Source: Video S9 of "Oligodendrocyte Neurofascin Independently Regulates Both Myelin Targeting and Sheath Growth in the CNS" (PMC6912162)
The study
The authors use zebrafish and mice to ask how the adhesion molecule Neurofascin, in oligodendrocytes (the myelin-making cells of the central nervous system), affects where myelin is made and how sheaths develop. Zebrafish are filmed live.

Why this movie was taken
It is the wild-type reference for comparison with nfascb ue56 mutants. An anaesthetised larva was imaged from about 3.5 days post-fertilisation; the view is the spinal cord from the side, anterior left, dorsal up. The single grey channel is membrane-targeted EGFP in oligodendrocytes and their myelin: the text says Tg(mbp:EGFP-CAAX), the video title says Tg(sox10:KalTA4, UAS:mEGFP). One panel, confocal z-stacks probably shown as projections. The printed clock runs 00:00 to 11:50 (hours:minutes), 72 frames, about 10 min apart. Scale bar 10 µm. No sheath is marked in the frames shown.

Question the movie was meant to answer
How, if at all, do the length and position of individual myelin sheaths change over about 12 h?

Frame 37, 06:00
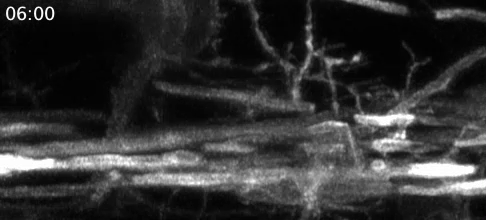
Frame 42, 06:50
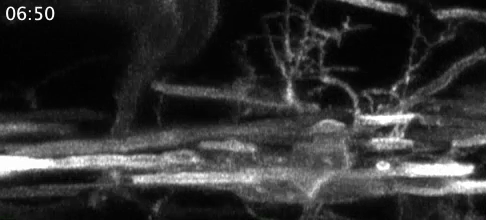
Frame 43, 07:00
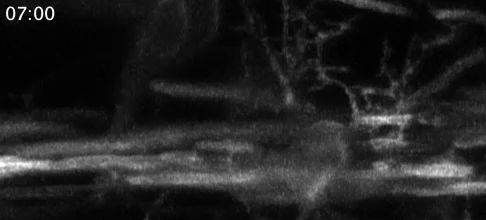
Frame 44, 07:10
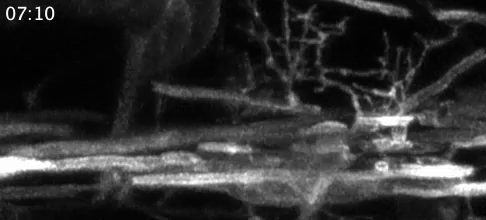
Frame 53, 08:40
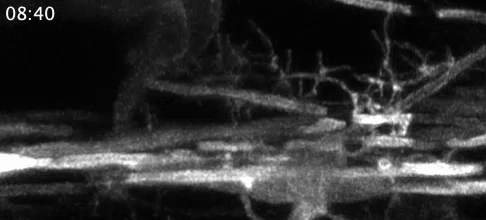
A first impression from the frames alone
An established short wrap appears to sprout its own exploratory branches, including an arch that later withdraws toward the wrap. Seen: the upper wrap is smooth and almost bare on top until about 05:10. A fine process then appears at its anterior end and becomes an arch. By 08:40-09:20 several upright branches stand on it. At 10:40 the arch is a thick stub rooted at the wrap with a free far end, and by 11:10 only a remnant is left. The wrap stays about 6 µm long throughout. Inference: retraction toward the wrap suggests the arch was an outgrowth of this sheath or its connecting process, not a supply line from the neighbouring arbor as the notes first considered. A sheath of stable length would then still be a base for target search. Established: oligodendrocytes explore while they make myelin, but exploration is usually placed on the cell's process tree. Alternative: the wrap's normal connecting process lies on it in projection and branches there.

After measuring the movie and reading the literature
Searching branches beside a short myelin sheath
At one short myelin sheath in one live fish, fine searching branches appeared and one drew back over several hours, but the flattened images cannot show whether they grew from the sheath or from a cell process lying against it.

The test that would settle this, looking at individual z-planes or a singly labelled cell, could not be run. My one substitute, a ridge score for a process continuing below the wrap, did not support continuation and could not discriminate. What follows concerns one wrap and one arch in one larva.

During spinal cord myelination an oligodendrocyte searches with fine processes while it wraps axons with others. Can a formed short sheath itself send out searching branches?

The events are real. Above a wrap of roughly 6-7 µm, the branch count rises from 0.5 (f17-30) to 3.2 (f41-65), then falls. A nub at the wrap's anterior end at f31 becomes an arch. From f61 to f65 its tip draws back toward the wrap at about 1.4 µm per 10 minutes, leaving a remnant. Wrap length stays within about 5.5-7.4 µm. Focus loss or repeated frames do not explain this.

The first reader's history is incomplete. In f1-14 a thick branched stalk passed this same end, from below several wraps to well above them; only about f17-30 is quiet. As the arch forms, thin process also appears beneath the wrap and links it to the next. By eye the arch then meets the neighbouring arbor, though a strict trace confirms this in only three frames. At f41 that arbor's own stem disappears while the arch stays strong. Together with the later withdrawal this argues for a root on the wrap side, as the reader thought. It does not tell sheath membrane from a process lying against it.

Video S1 shows the ordinary version in one process of one sparsely labelled cell: it crosses a young sheath, nearly disappears beyond it, regrows with branches within about an hour, and withdraws while the sheath remains. I saw this clearly in 1 of 5 other movies; four were only sampled. The paper labels exploratory process retraction in Fig 5A' and says exploration and sheath formation run in parallel. Fig 6I-I' uses the present movie but marks only another, growing sheath.

Against my reading: the quiet interval, a first nub that sits on the wrap, and the unsupportive ridge test. Published protrusions from internodes in fixed mouse nerve (PMC13273360) keep a sheath origin conceivable.

My judgement: about 70% a passing or feeding process, 15% another cell, 14% true sheath sprouting, 1% artefact. It is one more example of a known behaviour whose origin remains untested.

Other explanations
(1) Sprouting from sheath membrane (about 14%). For: bare interval before onset, first nub on the wrap, several feet on its dorsal side, withdrawal toward it. Against: earlier stalk at the same place, process beneath the wrap at the same moment, foot apparently passing the end by eye. Not excluded.
(2) Process of a different cell above or below the wrap (about 15%). For: dense labelling; the arch meets the neighbouring arbor. Within this, the arch as a supply line from that arbor: its withdrawal toward the wrap (f61-66) and its survival after the arbor's stem is lost (f41) speak against it. Not excluded, because z is missing.
(3) Focus, display or splice artefact (about 1%). Against: no correlation drop of the size seen in real dim frames; changes persist for about 40 frames.

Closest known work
PMC6912162 (opened: passages, Figs 5 and 6, Video S1), nearest: cells making sheaths also extend and retract exploratory processes, including one passing a short sheath. Left as new: only that this is seen at one more wrap, at about 3.5 dpf or later, with a nearly stable length; sheath origin would be new but is untested.
PMC13273360 (opened by passage): MBP+ protrusions along processes and internodes in fixed early mouse optic nerve; no live branching or retraction in the passages read.
PMC10198724, PMC6739339, PMC10767123 (opened by word search): no relevant passage returned, which is not proof of absence.
PMC7523326 (abstract only): process sampling, sheath stabilisation and pruning.

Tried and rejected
Ridge continuity below the wrap: came out against continuation and did not discriminate. Connected-component arch length: breaks and jumps; used only for f61-63 and f65. Automatic process length in Video S1: captured by a neighbouring cell, replaced by viewing. Focus jump at f31-32: not supported. Searches for sheath filopodia or bridges gave only PMC13273360 as a close lead.

